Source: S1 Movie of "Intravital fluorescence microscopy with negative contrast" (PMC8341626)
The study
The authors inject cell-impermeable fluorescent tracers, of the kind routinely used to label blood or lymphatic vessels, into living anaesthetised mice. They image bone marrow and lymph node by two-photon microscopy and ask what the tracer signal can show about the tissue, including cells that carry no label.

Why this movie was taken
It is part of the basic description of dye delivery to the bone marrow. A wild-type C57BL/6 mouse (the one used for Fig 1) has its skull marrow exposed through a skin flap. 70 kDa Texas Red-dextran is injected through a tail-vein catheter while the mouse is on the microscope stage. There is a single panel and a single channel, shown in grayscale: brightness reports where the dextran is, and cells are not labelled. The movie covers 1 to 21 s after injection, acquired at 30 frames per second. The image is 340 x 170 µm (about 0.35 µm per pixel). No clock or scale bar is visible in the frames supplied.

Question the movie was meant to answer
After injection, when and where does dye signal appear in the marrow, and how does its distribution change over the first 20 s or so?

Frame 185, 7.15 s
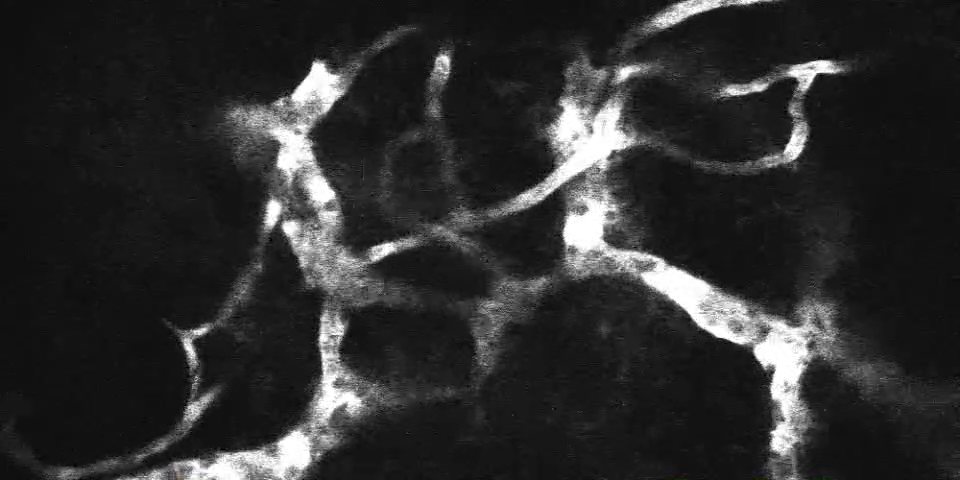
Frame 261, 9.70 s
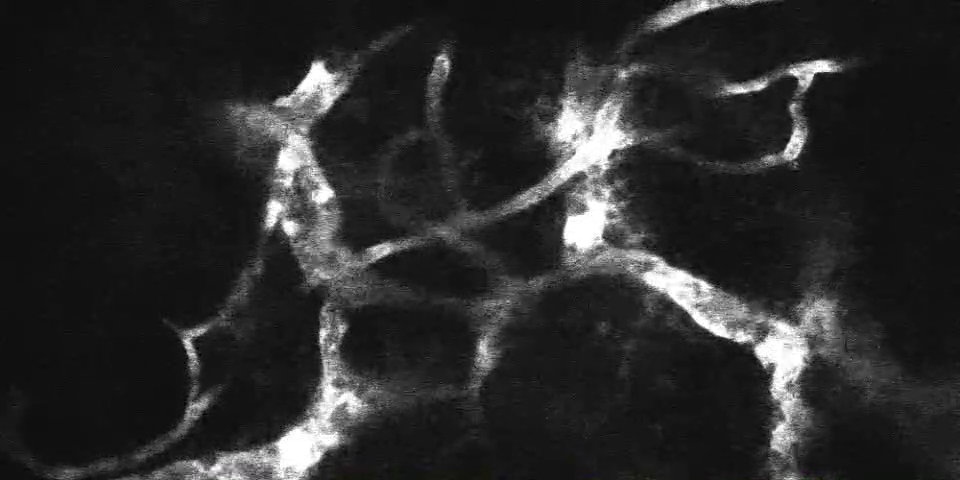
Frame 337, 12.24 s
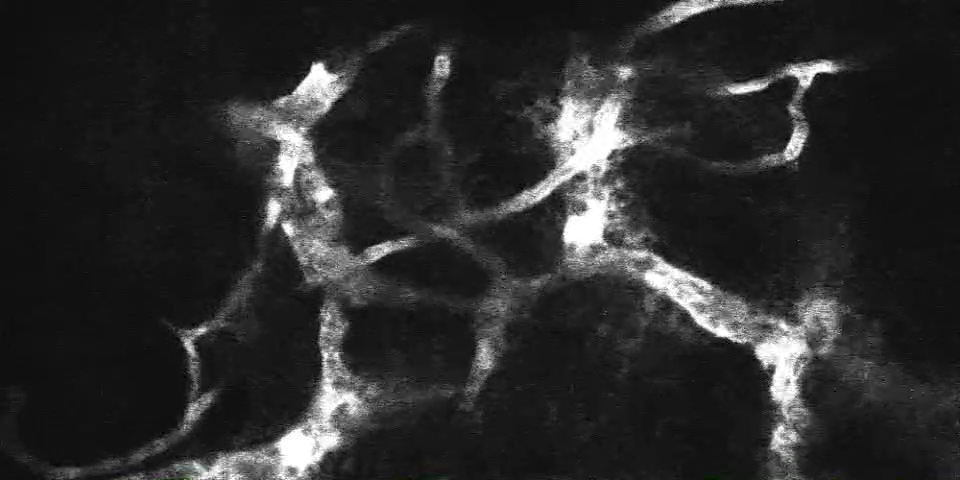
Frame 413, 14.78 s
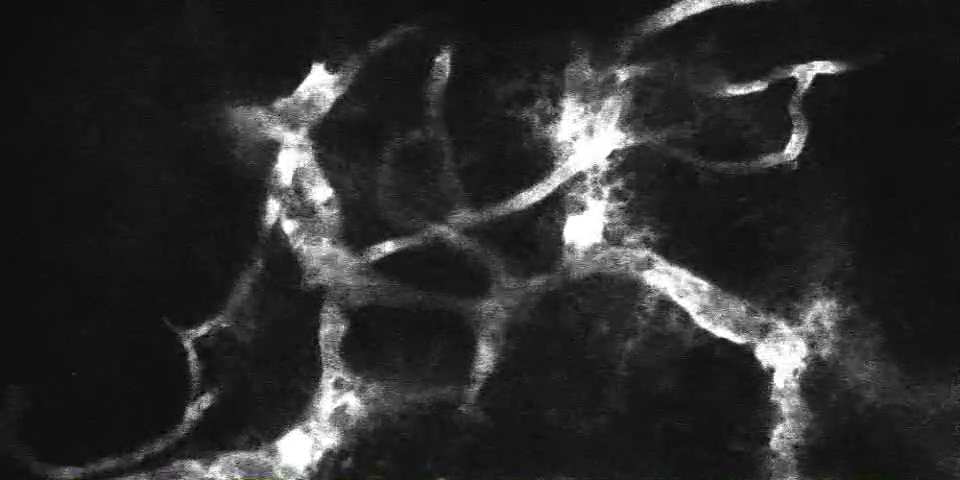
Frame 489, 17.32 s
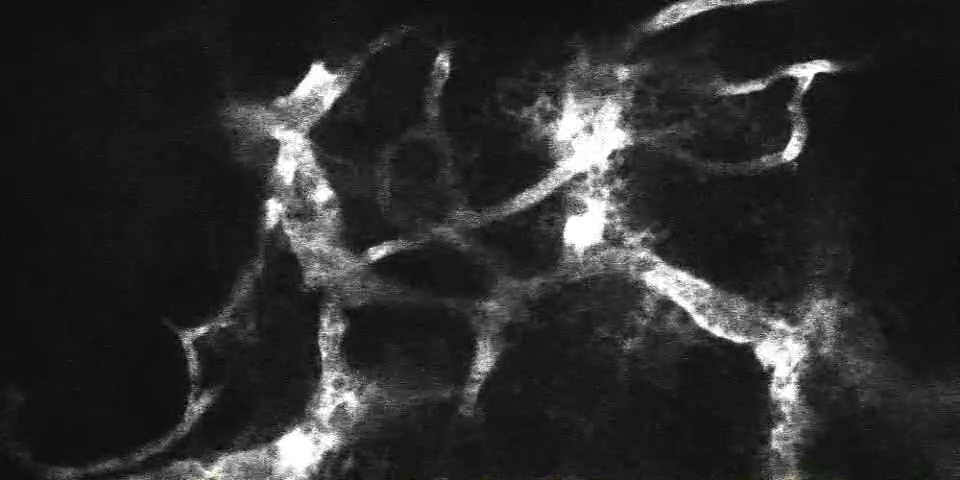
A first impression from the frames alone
One sinusoid leaks on one side and at its junction, while the facing wall keeps a sharp edge. Seen: mesh builds at the tributary junction and below the upstream part of the broad sinusoid. Most of the wall facing the large dark area between sinusoid and capillary loop keeps a clean edge to 21 s, although the plasma inside is bright. Both walls belong to one vessel with similar arrival time, so dye supply alone does not readily explain the difference. Inference: permeability or the space available outside the wall may vary around a single vessel, perhaps with pericyte cover, transmigration sites or tightly packed cells. This is finer than the vessel-to-vessel patchiness in the notes.

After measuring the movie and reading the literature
A marrow vessel leaks unevenly across its wall
In the first 20 seconds after dye injection, a stretch of about 20 micrometres of one wide marrow blood vessel leaks dye on one side while the facing wall stays almost dark, although the dye inside is about equally bright along both walls for much of that stretch.

Marrow sinusoids are leaky, and the source paper uses that leakage to outline unlabelled cells. The question was whether one broad sinusoid leaks evenly around its wall in the first 20 s.

Limits first. No z-stack covers the filling, so another depth is untested, and wall permeability cannot be separated from the space available outside. A count over traced vessels also argues against a general rule: only 2 of 30 usable 10 µm bins in this movie were strongly one-sided, both in this sinusoid.

Within that stretch the finding holds. The upper wall, facing the dark area inside the capillary loop, stays sharp, while a mesh of dye grows outside the lower wall. At 20 s the strip outside reads about 77 below and 30 above, from 26-32 and 19-22 at 5.5 s, while the lumen dimmed. All 4 finer bins from 21 to 34 µm along the vessel agree, with any of three wall definitions.

The title overstates the extent. At 42 µm both walls gain equally little, and the downstream lower wall is clean. I first read the pattern as patches that switch sides. The count weakened that: the upstream upper patch adjoins another vessel, and the downstream upper excess is about twofold.

Dye supply is not enough to explain the difference. Where integrated lumen dye is equal along both walls, leakage still differs 3-6 fold. Fixed overlap with a sloping wall should dim with the lumen, but the strip brightens. Half-rise times go from about 11 s beside the wall to about 14 s 50-60 px away, as outward spread would give. Against this, signal at 60-80 px is not a smooth decline and in places rises early, which keeps an out-of-plane source open.

By 4 min the published panel shows wide bright gaps below the leaky stretch and packed cells above the clean one. This favours extracellular space as a contributor, but gaps could look bright because more dye leaked. Both sides are filled by then, so the clean wall is slow in this plane, not sealed. Pericytes and transmigration were not imaged.

A second mouse gives weak support: 1 of 3 bins in a curved sinusoid passes the same threshold, with a raised baseline.

Fig 1c shows the unevenness without comment. The nearest paper opened measures marrow dextran leakage and its dependence on cell density as field averages; others compare vessel types. My searches found no facing-wall measurement, though two likely papers were not obtained. This is a modest single-vessel case of known leakiness.

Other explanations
1. Source at another depth, or sloping wall or hidden branch (about 25%). For: single plane; lower strip already brighter at 5.5 s (32 v 21.6); non-monotonic far signal at 60-80 px. Against: half-rise is earliest near the wall; the strip rises while the lumen dims, so a fixed overlap with the lumen cannot be the growth. 1.15 NA two-photon objective limits but does not exclude it.
2. Unequal dye supply inside the lumen (under 5% as the whole cause). For: downstream, lumen beside the lower wall is brighter (214 v 159 at 20 s). Against: at 21-25 µm exposure is equal (3328 v 3227; 3061 v 3302) but leakage differs 3.2 and 5.7 fold; at 42-55 µm the lower wall has more exposure and equal or less leakage. Late lumen values are partly clipped; unclipped means at 2.5 and 4 s near x=679 are similar (114 v 125; 163 v 173).
3. Leak from the neighbouring tributary, for the upstream upper-wall patch only (about 50% for that patch): it lies next to it, so I no longer use it to claim that sides switch.
4. Drift, splices or scaling (about 1%): a check.
5. Bone outside the clean wall (under 1%): Fig 1d shows cells there.

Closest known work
Nearest opened: PMC7736317 (in part): calvarial marrow dextran time-lapse in mice; uptake starts immediately after perfusion, permeability and extracellular fraction are fitted, and dye uptake falls with cell density. Same: fast leakage, role of space. Differs: 150 kDa, field averages. What is left as new is only the within-vessel, facing-wall difference, in one vessel.
PMC5598545 (in part): normal Nestin+ marrow vessels leak less than Nestin-; differences between vessel types, minutes.
PMC12625855 (in part): 40 and 70 kDa dextran leaves marrow vessels readily; CAR-cell RANKL controls it; whole-field index.
PMC8063926 (in part): electron microscopy; sinusoid wall only partly underlain by reticular cells, which retract near megakaryocytes; no preformed gaps. Possible structure, not a leakage test.
PMC6023894 (in part): CAR cells and matrix around sinusoids; no leakage test.
PMC9827561 (keyword search only, no match; abstract seen): endothelial transmigration hotspots limit leakage; marrow not found.
PMC8341626 (source). Itkin 2016 and Bixel 2017 were sought by recalled id but not obtained, so unchecked.

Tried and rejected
General rule that marrow sinusoids leak one-sidedly: not supported (2 of 20 wide usable bins in S1, both this vessel). Leaky patches that switch sides along the vessel: my first wording, withdrawn as a main claim because the upstream patch is next to the tributary and the downstream excess is only about 2-fold. A whole leaky side: rejected, both walls are equal at 42 µm. Dye supply: not sufficient. Bone: rejected. Strips contaminated by neighbouring vessels (S1 left trunk, straight vessel, tributary) and the S2 diagonal trace that failed in a check were not used; the diagonal was re-traced in a check.

